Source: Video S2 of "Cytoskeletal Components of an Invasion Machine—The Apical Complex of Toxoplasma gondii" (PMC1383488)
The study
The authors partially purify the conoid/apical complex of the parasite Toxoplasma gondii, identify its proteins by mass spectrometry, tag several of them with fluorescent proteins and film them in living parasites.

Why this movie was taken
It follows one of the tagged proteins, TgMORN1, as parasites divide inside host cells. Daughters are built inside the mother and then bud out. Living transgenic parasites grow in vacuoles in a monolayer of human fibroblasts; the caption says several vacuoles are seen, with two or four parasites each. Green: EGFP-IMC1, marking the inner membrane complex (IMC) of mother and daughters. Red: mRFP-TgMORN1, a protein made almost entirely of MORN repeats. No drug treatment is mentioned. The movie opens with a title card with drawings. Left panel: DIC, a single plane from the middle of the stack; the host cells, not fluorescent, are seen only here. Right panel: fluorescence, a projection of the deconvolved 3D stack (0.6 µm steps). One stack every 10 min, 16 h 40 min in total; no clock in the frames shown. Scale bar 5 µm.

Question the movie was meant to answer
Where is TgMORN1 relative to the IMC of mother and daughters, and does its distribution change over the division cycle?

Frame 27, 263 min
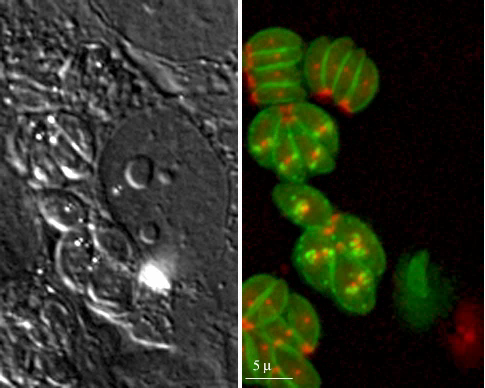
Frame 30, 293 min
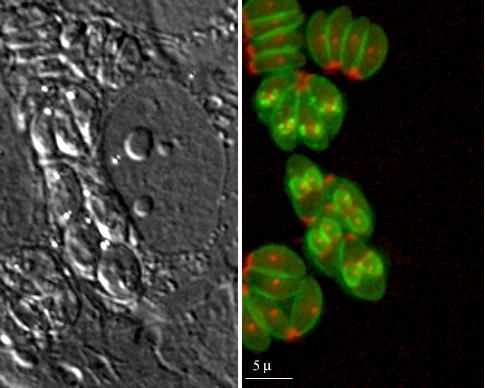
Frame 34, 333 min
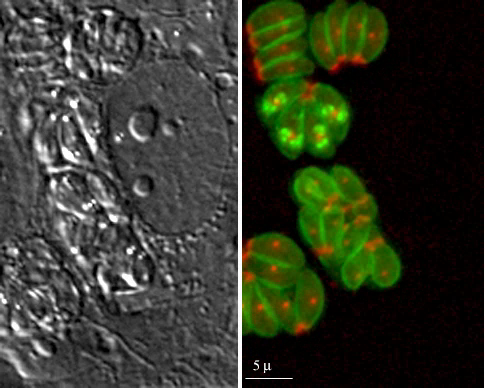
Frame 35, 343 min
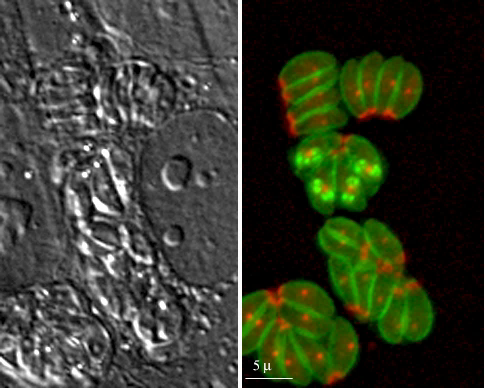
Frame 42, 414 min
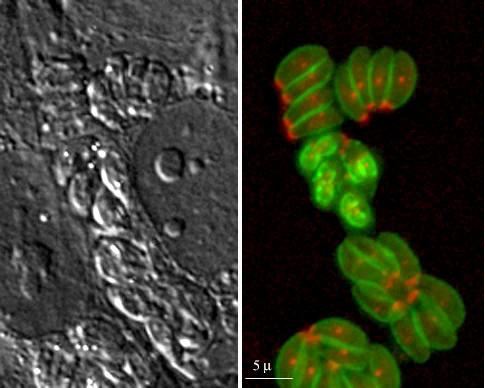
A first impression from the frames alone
Two adjacent vacuoles bud at the same time at very different speeds. Frames: both foursomes show their first IMC1 patches between about 222 and 253 min. The lower one has paired outlines by 293 min and about eight parasites by 333-343 min. The delayed one keeps bright, discrete IMC1 foci around central TgMORN1 until about 364-384 min and separates only around 505-556 min. Shell shape, inner spots and basal TgMORN1 bars look normal, only late. Knowledge: endodyogeny usually runs as a tightly timed programme. Inference: similar light dose and neighbouring host space argue against simple global photodamage. A vacuole-specific cause is more likely, such as nutrient access, a delayed nuclear or centrosome cycle, excess EGFP-IMC1, or local damage. IMC1 delivery continues while shell elongation lags, so supply and assembly seem separable.

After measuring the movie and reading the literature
One parasite vacuole buds slowly, then looks abnormal
Two neighbouring groups of four Toxoplasma began building daughters within 10-20 minutes of each other, but one (1 of 4 groups followed from start to finish) took nearly three times as long, gathered excess scaffold signal, and ended as a tightly packed clump.

No test of cause was possible: the movie has no stage markers, raw stacks or light controls. My one automatic test of a basal-ring defect failed to separate the delayed vacuole from its neighbours. What stands is a timing and brightness difference in 1 of 4 vacuoles followed through budding.

Toxoplasma builds two daughters inside each mother: IMC1 shells appear, lengthen behind a basal TgMORN1 ring, and emerge. The lower foursome starts at frame 24 and the middle one at frames 25-26. The lower has long shells by frames 30-32 and emerges by 33-34. The middle still has compact foci at frames 34-38 and emerges around 51-53. Durations are about 90-100 min for the lower and an earlier vacuole, 180-200 min for a later one, and 260-280 min for the delayed one. Bright IMC1 lasts 80-100 min in the three others and 360 min here. Display scaling is excluded: upper cells stay at 74-80 from frame 25 to 64 while the delayed vacuole rises to 1.75 times their level. Its brightest spots are no brighter than those of the later foursome; the excess is in mean level and duration.

The first reader called the outcome normal but late. By eye I see broad MORN1 patches instead of crisp bars, and progeny packed together to the last frame. This is visual and unblinded; some progeny are elongated at the end, tilt may shorten others, and I cannot say that daughters are conjoined. Extra daughters are unlikely: each mother shows two lobes.

The cause is untested. A division that stalled in one clone of connected sisters, in a stressed culture, fits best. A published study links slow and arrested replication to environment and light (PMC4134349), and the later foursome here is also slow. Against general light damage, red in the upper cells does not fade between frames 22 and 64 and the lower neighbour is on time. Over-expressed MORN1-YFP is known to arrest IMC growth (PMC2924399), but red here is no higher than next door.

The source-paper passages found by keyword, and Figs 6, 10 and 11, show the normal path; Fig. 6F is a drug-induced resemblance. What remains new is small: a single vacuole in which IMC1 signal keeps accumulating while elongation lags. Arrested or slowed IMC assembly is already known, so this is a new case of a known kind.

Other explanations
1. Timing variability with normal outcome, the first reader's version (about 15%). For: some D progeny are elongated, and the basal defect failed automatic measurement. Against: long IMC1 overshoot and packed progeny to frame 100.

2. Tagged MORN1/IMC1 excess as main cause (about 15%). For: published MORN1-YFP arrest of IMC growth. Against: red no higher in D; baseline green similar to neighbours at frame 22 (86 against 84).

3. Uniform photodamage or cooling alone (about 5%). For: U slower. Against: L is normal in the same period, red is stable in upper cells.

4. Multi-daughter endodyogeny (about 4%). For: many red dots at frames 50-54. Against: two green lobes per mother; such parasites are reported to bud in synchrony with the vacuole.

5. Crowding by host nucleus and neighbours (about 3%). L lies in the same strip.

6. End-on view hiding shells (about 2%). It could make some progeny look short, but not the threefold delay, since mothers face different ways and the image is a projection.

7. Display or splice artefact (about 1%). Stable neighbours, no repeated frames flagged.

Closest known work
Nearest: PMC4134349 (opened, passages): live IMC imaging, emergence about 180-210 min after GAP40 initiation, IMC1 appearing later; slow or arrested parasites attributed to environment or phototoxicity. Same: variable speed in imaged cells. Differs: slow cells there were quantitatively normal, arrested ones were excluded. Left as new: one vacuole that starts with its neighbour, overshoots in IMC1, and emerges late.

PMC2924399 (opened, passages): MORN1 knock-out leaves conjoined unconstricted daughters; cites MORN1-YFP over-expression arresting IMC formation soon after initiation. Same kind of defect; here no lesion is known and conjoining was not resolved.

PMC2816694 (opened, passages): TgMORN1 knock-out with wide irregular posterior ends and cytokinesis defects; genetic cause.

PMC7289922 (opened, passages): 4-5% of tachyzoites make 3-4 daughters; mutants lacking building blocks fail to start budding. D starts on time with two lobes.

PMC9103881 (opened, passages): the cytoplasmic bridge keeps sisters synchronous, which fits four sisters delayed together.

Not opened (abstract openings only): PMC13175489 (IMC1 loss), PMC11377541 and PMC12425318 (PP2A and emergence).

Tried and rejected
Automatic centre tracking lagged at stage jumps; hand centres used instead. LoG red-spot counts picked up noise. Green focus counts were noisy. The red-bar detector included maternal caps and did not separate D from L or U: this counts against my visual reading of a basal MORN1 defect. Extra daughters per mother: dropped after green-only enlargement showed two lobes. General red fading as a sign of light damage: withdrawn, since red in the upper, mostly interphase cells is stable from frame 22 to 64. "All progeny stay round": withdrawn, since some are elongated at frame 100. Video S1 has no relevant markers.

